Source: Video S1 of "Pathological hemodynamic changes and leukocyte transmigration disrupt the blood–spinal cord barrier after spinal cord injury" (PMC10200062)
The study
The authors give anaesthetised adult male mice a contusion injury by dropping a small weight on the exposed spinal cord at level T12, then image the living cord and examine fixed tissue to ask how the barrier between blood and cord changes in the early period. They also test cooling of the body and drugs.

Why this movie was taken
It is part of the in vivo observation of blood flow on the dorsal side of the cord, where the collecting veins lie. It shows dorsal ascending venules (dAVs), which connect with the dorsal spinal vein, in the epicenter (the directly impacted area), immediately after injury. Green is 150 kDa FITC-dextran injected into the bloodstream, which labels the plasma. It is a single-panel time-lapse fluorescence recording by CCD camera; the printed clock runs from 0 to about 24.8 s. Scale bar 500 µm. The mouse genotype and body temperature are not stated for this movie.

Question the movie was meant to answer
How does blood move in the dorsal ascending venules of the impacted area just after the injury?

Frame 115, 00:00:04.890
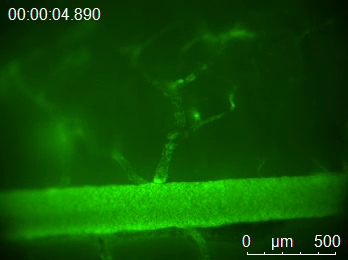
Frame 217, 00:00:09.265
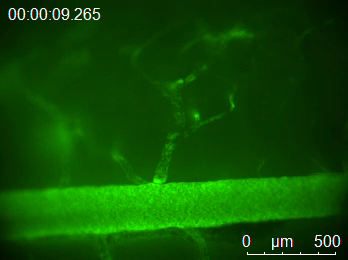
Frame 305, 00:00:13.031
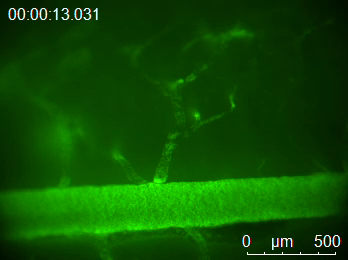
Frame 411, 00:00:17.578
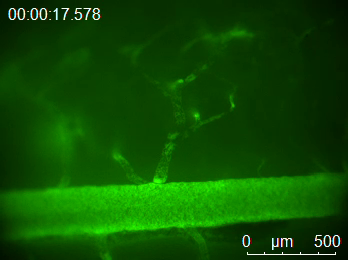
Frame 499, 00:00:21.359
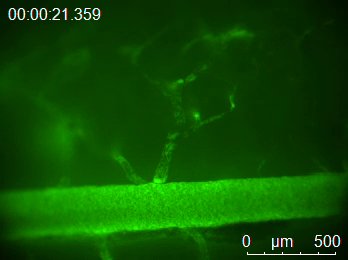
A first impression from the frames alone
A stalled venule restarts within the recording, surges and slows, then clears behind a plasma front. From the earlier notes, partly visible in the sheets: its dark red-cell column is fixed until about 8.5 s, then moves at about 100-140 µm/s, slows near 11 s, surges briefly near 15 s, and is displaced by a plasma front from about 16 to 19 s. Established: clumped red cells resist flow at very low shear and yield once driving stress is sufficient. Inference: some immediate post-impact stasis is a reversible jam that releases in seconds, with stop-and-go flow as clumps break. A change in arterial inflow or a relaxing constriction could also do it.

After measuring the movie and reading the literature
A nearly stalled cord venule restarts, then slows
Minutes after a bruise to a mouse spinal cord, one nearly still surface venule starts moving on camera and nearly stops twice more, and both of its bursts of flow coincide with sliding of a still band of blood beside the main vein.

Pressure, platelets, the vessel wall and the lumen at the venule's mouth were not imaged, so what follows describes movement in one vessel of one animal; its cause is untested.

Soon after a contusion, some venules draining the dorsal cord hold nearly still columns of red cells. The first reader said one of them restarts during the recording. It does: 1 of 4 venules tracked. Its kymograph is almost flat until about 8.5 s, with creep of a few µm/s, and then streaks run toward the dorsal vein. Tracking gives 0 µm/s before, at a resolution of 17 µm/s, and 33-50 µm/s just after. Global image shift is at most 0.1 px. The three other venules do not change at that moment.

The reader's outline holds, but the speeds and ending need changing. The column nearly stops at 13-14.6 s, restarts near 15 s, is replaced by a plasma front moving at 17 µm/s, and nearly stops again from 19.6 s. One of my own methods still reads slow motion in these pauses, so complete arrest is not shown. Near-arrest of a plasma-rich column is hard to blame on packed cells in that segment. In Video S2 the same venule creeps, surges, runs fast and slows again. This vessel is intermittent, not unblocked once.

A second finding was not in the reader's note. A band with red-cell texture beside the dorsal vein is still until 8.5 s and slides away from the venule's mouth in 2 of 2 bursts (109 and 43 µm), pausing between them (r = 0.93). In Video S2 this does not repeat: the band creeps at 0-3 µm/s, unrelated to faster venule flow (r = -0.15). My reading is that outflow first went into the band and later straight into the vein, but that later outlet was not seen. The band could be a collateral vessel or spilled blood: movement fell with distance in the first burst but was nearly uniform in the second, and the band's edge did not clearly widen.

The source paper already reports that stasis appears, usually lasts under 5 minutes and is quickly eliminated. Figs 1, 4 and S4 were viewed; Figs 2, 3 and 5-8 were not. What remains new is the seconds-scale time course and the side band. Transient trauma-linked stalls are known in brain capillaries.

A deciding test would image the venule mouth faster, with a vessel-wall label, in several animals.

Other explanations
1. Red-cell jam yielding under shear (first reader), about 20%. For: abrupt speed-up after near-stasis; stop-and-go. Against: the segment nearly stops again at 19.6 s when plasma-rich. A jam elsewhere is untested.
2. Bleeding from the mouth into the space beside the vein, about 25%, overlapping the first. For: band speed falls with distance in the first burst (peaks about 51, 34, 12 µm/s near, middle, far; the middle peak is a poor match). Against: nearly uniform in the second (17, 13, 12); band edge shifts 1-2 px in both directions.
3. Change in arterial inflow or tone as sole cause, about 20%. Against: the 3 other venules tracked do not change at 8.5 s. A local feeder out of view, or constriction, is not excluded: the diameter measurement was unreliable.
4. Motion, focus or compression artefact, below 3%. A jerk recurs every 14-16 frames; detected jerks fall at frames 189 and 203, bracketing onset, so a breathing-linked nudge is possible as trigger, but 10 detected jerks before frame 189 did not start flow.

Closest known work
Nearest: PMC10200062 (source, opened): same vessel and movies; already reports reversible stasis. Left as new: the seconds-scale time course and the band moving in both bursts.
PMC7077429 (opened): transient microthrombi after mild brain trauma, seen from 30 min and cleared in about 10-30 min; capillaries of brain, not cord venules.
PMC11014502 (opened): light-induced clot in an ascending venule of mouse cord with static red cells; same vessel class, no restart in the passages read.
Not opened, search abstracts only: PMC12340613, PMC10495839 (brief brain-capillary stalls), PMC13681361 (review after brain trauma), PMC2033822 (intermittent flow in tumour venules).

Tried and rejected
Shear score without subtracting the static pattern gave near zero even for the clearly moving right-hand venule; rejected. Subtracting the window mean recovered that control but has a noise floor near 40-60 µm/s, as the still Y venule shows. Cross-profile diameter followed brightness; not used. Band thickening was inconclusive. Shear score in fast Video S2 gave unstable signs from under-sampling; decorrelation was used, so no firm peak speed is claimed.

